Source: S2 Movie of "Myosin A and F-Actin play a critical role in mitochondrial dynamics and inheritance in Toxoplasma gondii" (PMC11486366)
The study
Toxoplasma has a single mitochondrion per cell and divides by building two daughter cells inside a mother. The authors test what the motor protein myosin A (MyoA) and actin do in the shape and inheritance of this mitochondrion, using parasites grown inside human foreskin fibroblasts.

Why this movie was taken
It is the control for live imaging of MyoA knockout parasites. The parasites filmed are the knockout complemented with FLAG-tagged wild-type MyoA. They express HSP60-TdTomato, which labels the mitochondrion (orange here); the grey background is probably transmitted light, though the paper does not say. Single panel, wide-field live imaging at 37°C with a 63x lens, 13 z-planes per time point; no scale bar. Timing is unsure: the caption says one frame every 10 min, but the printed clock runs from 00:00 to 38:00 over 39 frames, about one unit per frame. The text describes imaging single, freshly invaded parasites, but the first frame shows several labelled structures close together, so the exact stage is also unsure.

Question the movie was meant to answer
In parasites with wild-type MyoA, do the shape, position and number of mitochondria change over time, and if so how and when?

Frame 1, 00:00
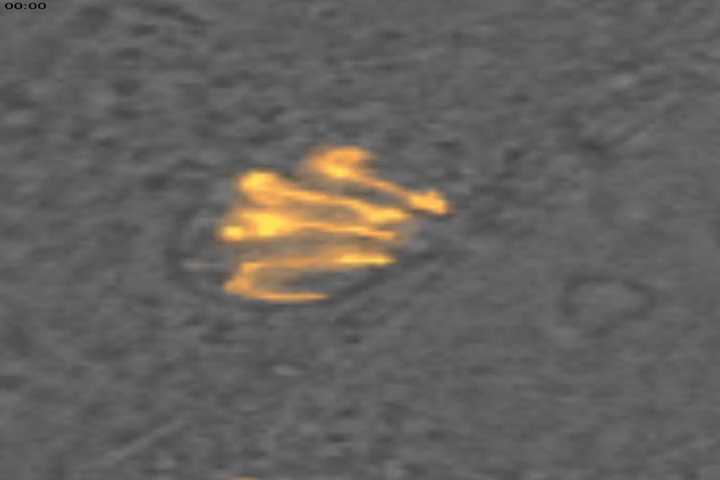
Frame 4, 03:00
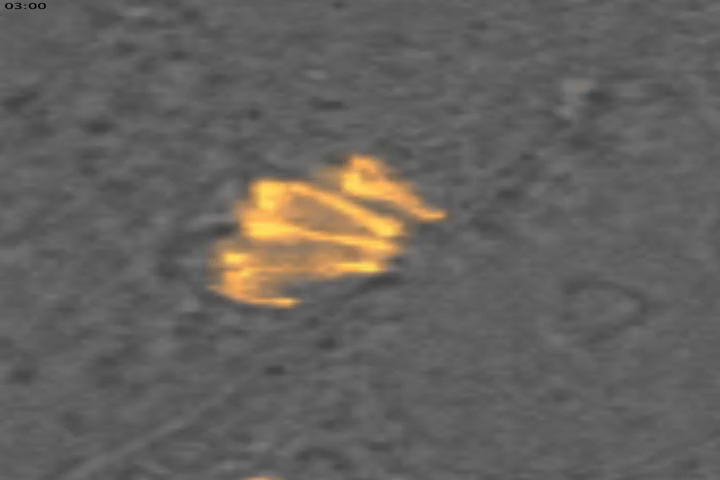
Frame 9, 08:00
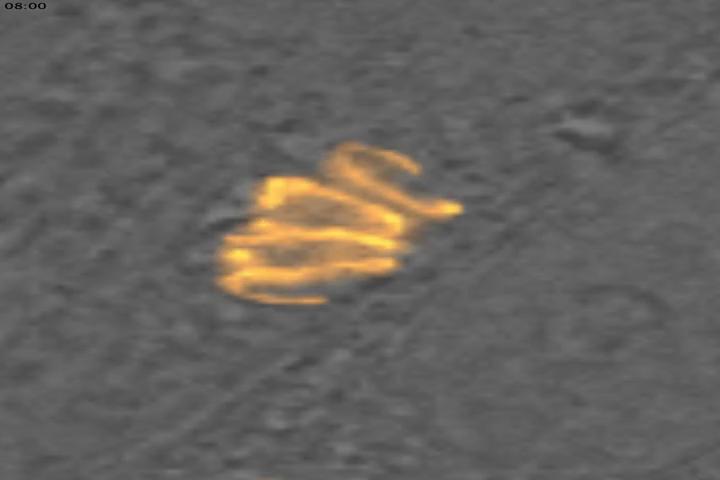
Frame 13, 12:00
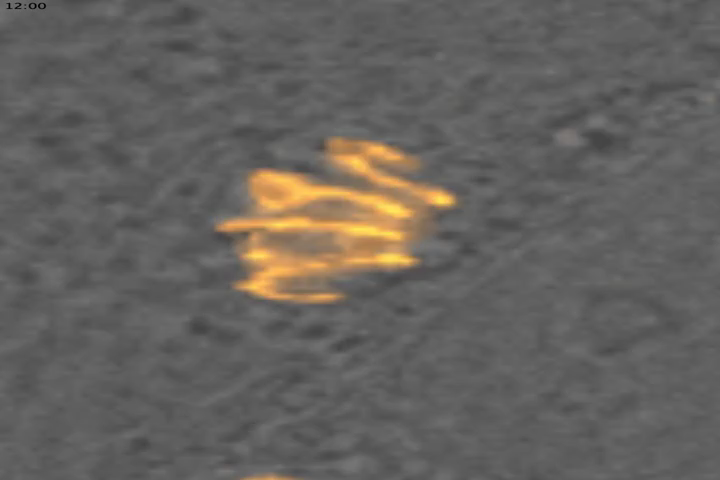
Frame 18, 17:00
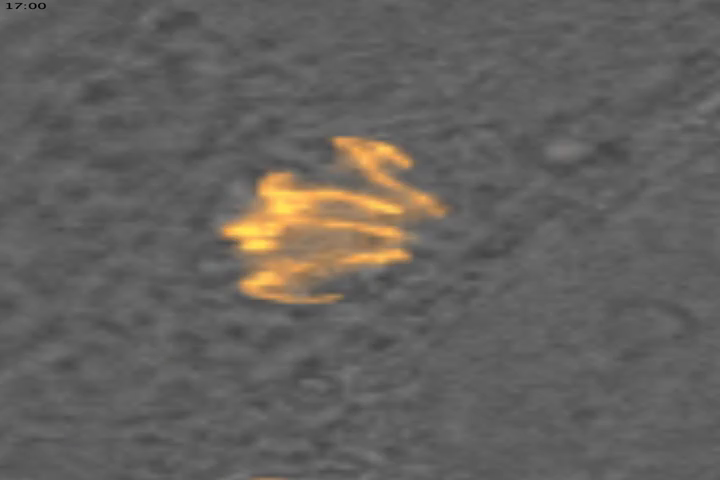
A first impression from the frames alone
The outer arm slowly extends along the cell while the inner arm does not, nearly closing the lasso. Seen: measured by eye from the bend, the outer arm spans about 0.6 of the inner arm's length in frames 1-18 and about 0.7 in frames 19-25. It fluctuates between about 0.7 and 0.95 in frames 27-31, and matches or exceeds the inner arm in frames 35-39. The inner arm is steady at first and looks slightly shorter at the end. The notes describe the U opening but not this one-way trend beneath the reversible wobble. Geometry: rolling about the cell's long axis should keep the tip at the same axial position, and tilting should foreshorten both arms. Inference: the free end may really be extending along the cell edge to close the lasso, perhaps as new contacts form with the inner membrane complex. A curved arm coming into focus is the main alternative.

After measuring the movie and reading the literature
One mitochondrial arm looks longer; cause unproven
In one parasite the visible part of one arm of the hairpin-shaped mitochondrion lengthens by about 60% until it matches the other arm, but the flattened movie cannot tell true growth from more of the arm coming into the imaged layer, and the file may actually show the mutant rather than the control.

What cannot be settled comes first. Telling growth from depth needs the z-stacks and a cell-edge marker, which the file lacks. The finding rests on 1 of 1 traceable hairpin in one movie, and its net change is within a random walk of the same steps (p = 0.35).

Toxoplasma keeps one tubular mitochondrion, usually a lasso around the cell edge. In the lowest parasite it looks like a hairpin with a long inner and a short outer arm. The first reader saw the outer arm catch up, and that is correct in projection. Its visible span rises from 100 to 159 px while the inner arm falls from 176 to 153, taking the ratio from 0.57 to 1.04. The rise is present in frames 1-25 (rho 0.78). The added part is dim: at a high threshold the outer span hardly changes. The end also retreats in frames 27-31 and returns in one frame.

The reader argued that rolling cannot move a tip along the cell axis. That holds only if the whole arm is captured, but the Methods give 13 planes at 0.15 micrometre, thinner than a parasite. A turn could reveal one arm and hide part of the other. The signal lost by the inner arm late in the movie roughly equals that gained by the outer, which a turn or a tubule sliding around the bend would both give. The upper parasite's mitochondrion shortens and broadens over frames 35-38, and earlier workers were hindered by parasites moving in Z. Against turning, the gap between the arms stays at 29-33 px near the bend, the tip is sharp, and no early haze marks a hidden arm, although the background is clipped to zero. I put depth or turning at 45%, extension or sliding at 35%, and fluctuation at 20%. New inner membrane complex contacts, the reader's proposed cause, are untested.

No other movie could test it: 0 of 3 has a followable hairpin. The source paper reports lasso re-formation 20-30 min after invasion but no arm measurement. The nearest earlier work, PMC5311943, shows lasso re-expansion and brief extensions. Only a slow advance of one arm would be new.

A by-product concerns the label. The file called S3, captioned knockout, carries a 10-min clock, and 2 of 9 "Complemented" panels of Fig 5B closely match it. S2 and S3 were probably exchanged, so this movie may be the knockout. Frame-to-frame change does not support that.

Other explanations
1. Real extension or sliding of the free arm along the cell edge, about 35%. For: near-fixed bend, constant arm gap, advancing sharp tip, rise already in frames 1-25, no early haze, near-constant summed arm signal (a roll also fits this). Against: random-walk p = 0.35, retraction in frames 27-31, dim distal part, one cell, no cell-edge marker.
2. Reversible fluctuation that happens to end long, about 20%. For: the same null; brief extensions of no more than 30 s are published; the upper parasite's arm moves both ways. Against: the steady early rise.
3. Tilt of a rigid hairpin alone: unlikely. An 85 px relative shift on a 175 px arm would need a larger depth difference than the slab allows and should foreshorten both arms (inference, not measured).
4. Bleaching, drift or display: rejected as sole cause. Lengths are bend-relative and total signal is steady, but the effect's size depends on threshold.
5. Preparation for division: not supported; no branching or extra arm is seen in this cell (by eye).

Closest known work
Nearest: PMC5311943 (Ovciarikova 2017; opened, passages read). Same: live remodelling of this mitochondrion, re-expansion from collapsed through sperm-like to lasso after invasion, stable contacts with the inner membrane complex, extensions toward the cell ends of no more than 30 s. It also warns of Z movement. Left as new: only a slow projected lengthening of one arm in an established vacuole, in one cell.
PMC11486366 (source, opened): lasso re-formation in 20-30 min after invasion; differs as above.
PMC9845740 (opened): IMC10-LMF1 tether needed for the lasso; no live arm tracking in the passages read.
PMC6448817 (opened): basal fission after division, and closed-circle mitochondria on DrpC loss; not this event.
PMC9894464 (opened): ring and arc classes in bradyzoite cyst images; no time course.
PMC10983951 (preprint of the source, opened): same movie claims.
PMC7018656 (LMF1 discovery; not opened, search abstract only).

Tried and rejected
- The first trace at threshold 45 dropped the dim arm in frames 35, 37 and 38; replaced by gap-tolerant tracing.
- The near/far sums in a check used a fixed start column and undercount the near part late; not used. A check starts relative to the bend.
- Background drift by phase correlation gave inconsistent values between patches; not relied on.
- Whether the two tips move oppositely throughout: no (r = -0.19, p = 0.25); only after frame 25.
- Whether the gap between arms changes as a simple roll predicts: no at 60 and 75 px, slight at 90 px. This lowered the turning reading from 55% to 45%.
- S1 versus main by frame correlation, to test the strain label: inconclusive, and against the swap if taken at face value.
- Upper parasite's outline before frame 28 could not be isolated well enough to measure.

